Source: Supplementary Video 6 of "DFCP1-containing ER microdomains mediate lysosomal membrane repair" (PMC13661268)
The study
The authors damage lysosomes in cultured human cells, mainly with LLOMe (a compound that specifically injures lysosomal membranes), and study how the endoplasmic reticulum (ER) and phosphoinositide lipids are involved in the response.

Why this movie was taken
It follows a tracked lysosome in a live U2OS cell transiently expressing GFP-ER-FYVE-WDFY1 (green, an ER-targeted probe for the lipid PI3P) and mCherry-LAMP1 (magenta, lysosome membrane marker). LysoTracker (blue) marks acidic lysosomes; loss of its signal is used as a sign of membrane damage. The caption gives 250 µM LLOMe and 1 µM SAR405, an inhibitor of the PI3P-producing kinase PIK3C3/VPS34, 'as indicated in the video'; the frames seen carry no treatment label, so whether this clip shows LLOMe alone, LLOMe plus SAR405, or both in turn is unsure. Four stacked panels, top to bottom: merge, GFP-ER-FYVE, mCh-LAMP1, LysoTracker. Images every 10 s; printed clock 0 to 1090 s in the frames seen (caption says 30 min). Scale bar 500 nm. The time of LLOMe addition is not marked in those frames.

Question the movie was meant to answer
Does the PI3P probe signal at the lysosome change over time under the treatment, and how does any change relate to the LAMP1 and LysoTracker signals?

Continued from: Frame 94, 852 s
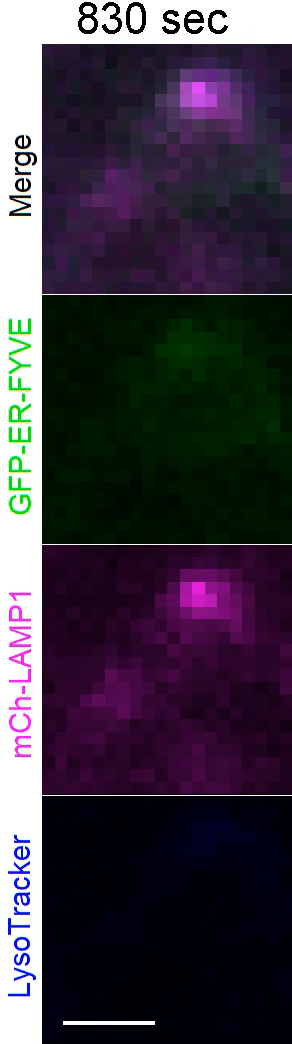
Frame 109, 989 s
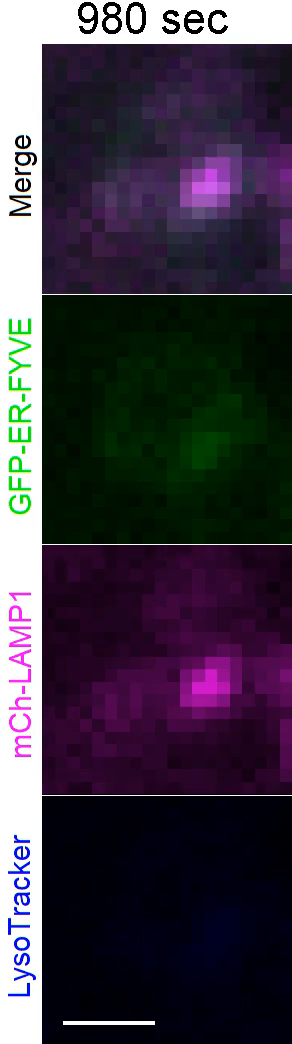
The lysosome stays discharged through 980 s, about five minutes after the SAR405 card, and the bright PI3P-probe ring does not return, but a dim version of it persists. ER-FYVE forms a hollow outline about 550 nm between rim centres, brightest as a patch on or beside the LAMP1-bright membrane, at 850 to 890 s and again from 960 to 980 s. Its rim stays near one fifth of the peak intensity. The size matches the earlier ring, so ER probably still surrounds much of the same space, marked either by unbound ER-anchored probe or by PI3P that turns over slowly or escapes inhibition. The enclosed centre is poor in all three markers, so what it holds is unknown.

A smaller LAMP1 focus lies against the main lysosome from 860 to 900 s, probably the earlier partner back in focus. At 930 s LAMP1, the ER-FYVE patch and the LysoTracker trace fade together, then return from 940 to 960 s, so the organelle most likely left focus briefly, assuming it is the same lysosome that returns.

Failure to rebuild the bright domain fits continued dependence on VPS34, and the study's SAR405-only clip also shows no broad recovery. The LysoTracker trace does not strengthen, so repair, if under way, has not restored measurable acidity.

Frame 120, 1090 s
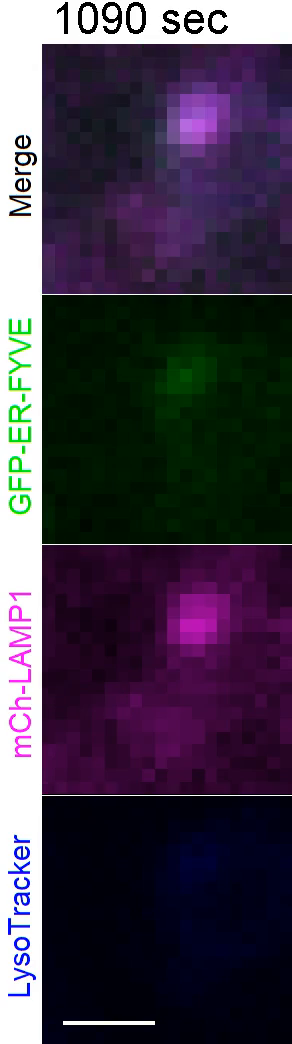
The discharged lysosome keeps a small PI3P-probe association but rebuilds no bright ring by 1090 s, about seven minutes after the SAR405 card. At 990 and 1000 s the ER-FYVE patch on the LAMP1-rich membrane still continues into a dim, hollow outline; it fades with LAMP1 at 1050 s and is back with it at 1060 s. That joint fading and return points to focus or movement rather than PI3P turnover, and strengthens the case for ER that stays close by, with or without a residual PI3P pool.

At 1060 s a separate acidic compartment is already visible beyond the tracked lysosome, so the LysoTracker-rich end of the elongated LAMP1 profile at 1070 s is best read as this visitor, probably with the tracked lysosome displaced against it. The compact, probe-positive lysosome is back by 1080 s. At 1090 s its LysoTracker is slightly above the preceding trace, yet only about a tenth of the starting level and amid diffuse dye nearby, so this is not established reacidification. Overall, acidity fell first, probe recruitment followed about four minutes later, and most of it disappeared around SAR405 addition, consistent with VPS34 dependence but not proof of it.

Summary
Lysosomes stay acidic only while their V-ATPase outpaces proton leak across a sealed membrane. LLOMe wounds that membrane from within, and VPS34 makes PI3P that an ER-anchored FYVE probe can bind where ER meets it. From 0 to 100 s the tracked lysosome kept strong LAMP1 and LysoTracker with no ER-FYVE enrichment. LysoTracker fell sharply at 110 to 120 s, just before the LLOMe card, and remained at a trace while LAMP1 persisted. A second LAMP1 compartment docked or overlapped by 280 to 330 s. ER-FYVE gathered focally from 370 s, extended into two arcs by 630 s, and became a nearly closed ring at 660 s, probably ER enveloping much of the pair. It weakened by a fifth at 670 s; after the SAR405 card it halved at 680 s and its bright part was almost gone by 700 s. A weak patch on the lysosome and, in many frames, a dim hollow outline of similar size remained, at about one fifth of peak, without established reacidification by 1090 s.

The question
Yes: the PI3P probe changes strongly at this lysosome, and the movie answers this clearly for one organelle. ER-FYVE is near background at 0, 90 and 180 s, forms a broad domain by 630 to 670 s, and is only a small patch at 1090 s. Acidity falls about four minutes before sustained recruitment, and LAMP1 persists throughout, although it dims and is often offset from the probe rim. The cause is only partly answered. LysoTracker fell before the LLOMe card, whereas in the study's LLOMe-only single-lysosome clip it declines over minutes after it, so LLOMe causation is unsure here. VPS34 dependence is better supported: the SAR405-only clip loses most probe foci within 20 s, and the LLOMe-only lysosome stays probe-positive to 1800 s. It is not proven, because weakening began before the SAR405 card. Repair was not shown.

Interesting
First, the ring is largely LAMP1-poor and encloses more than the lysosome (630 to 670 s). It could be ER wrapping or an omegasome-like domain. The shape is clear, its identity uncertain; volumetric imaging with DFCP1, WIPI2 and an untethered ER marker, or correlative EM, could decide. The probe may itself create contacts, so a PI3P-binding mutant and an untethered FYVE sensor are needed.

Second, the probe starts at focal patches and spreads minutes after acidity is lost. PI3P production or ER contact may follow a slow upstream step, rather than proton leak itself. The delay is clear here, its generality unknown; compare galectin-3, ESCRT and VPS34 timing across many lysosomes, and use bafilomycin to remove acidity without wounding.

Third, a dim hollow outline and a brighter patch outlast SAR405 (clearest at 790 to 1000 s), at the size of the lost ring. ER may stay wrapped after most PI3P is gone, or a protected PI3P pool may remain. The outline is faint but recurrent, its meaning uncertain; test the mutant probe, a PI3P-independent ER marker such as VAPB, and a higher SAR405 dose.

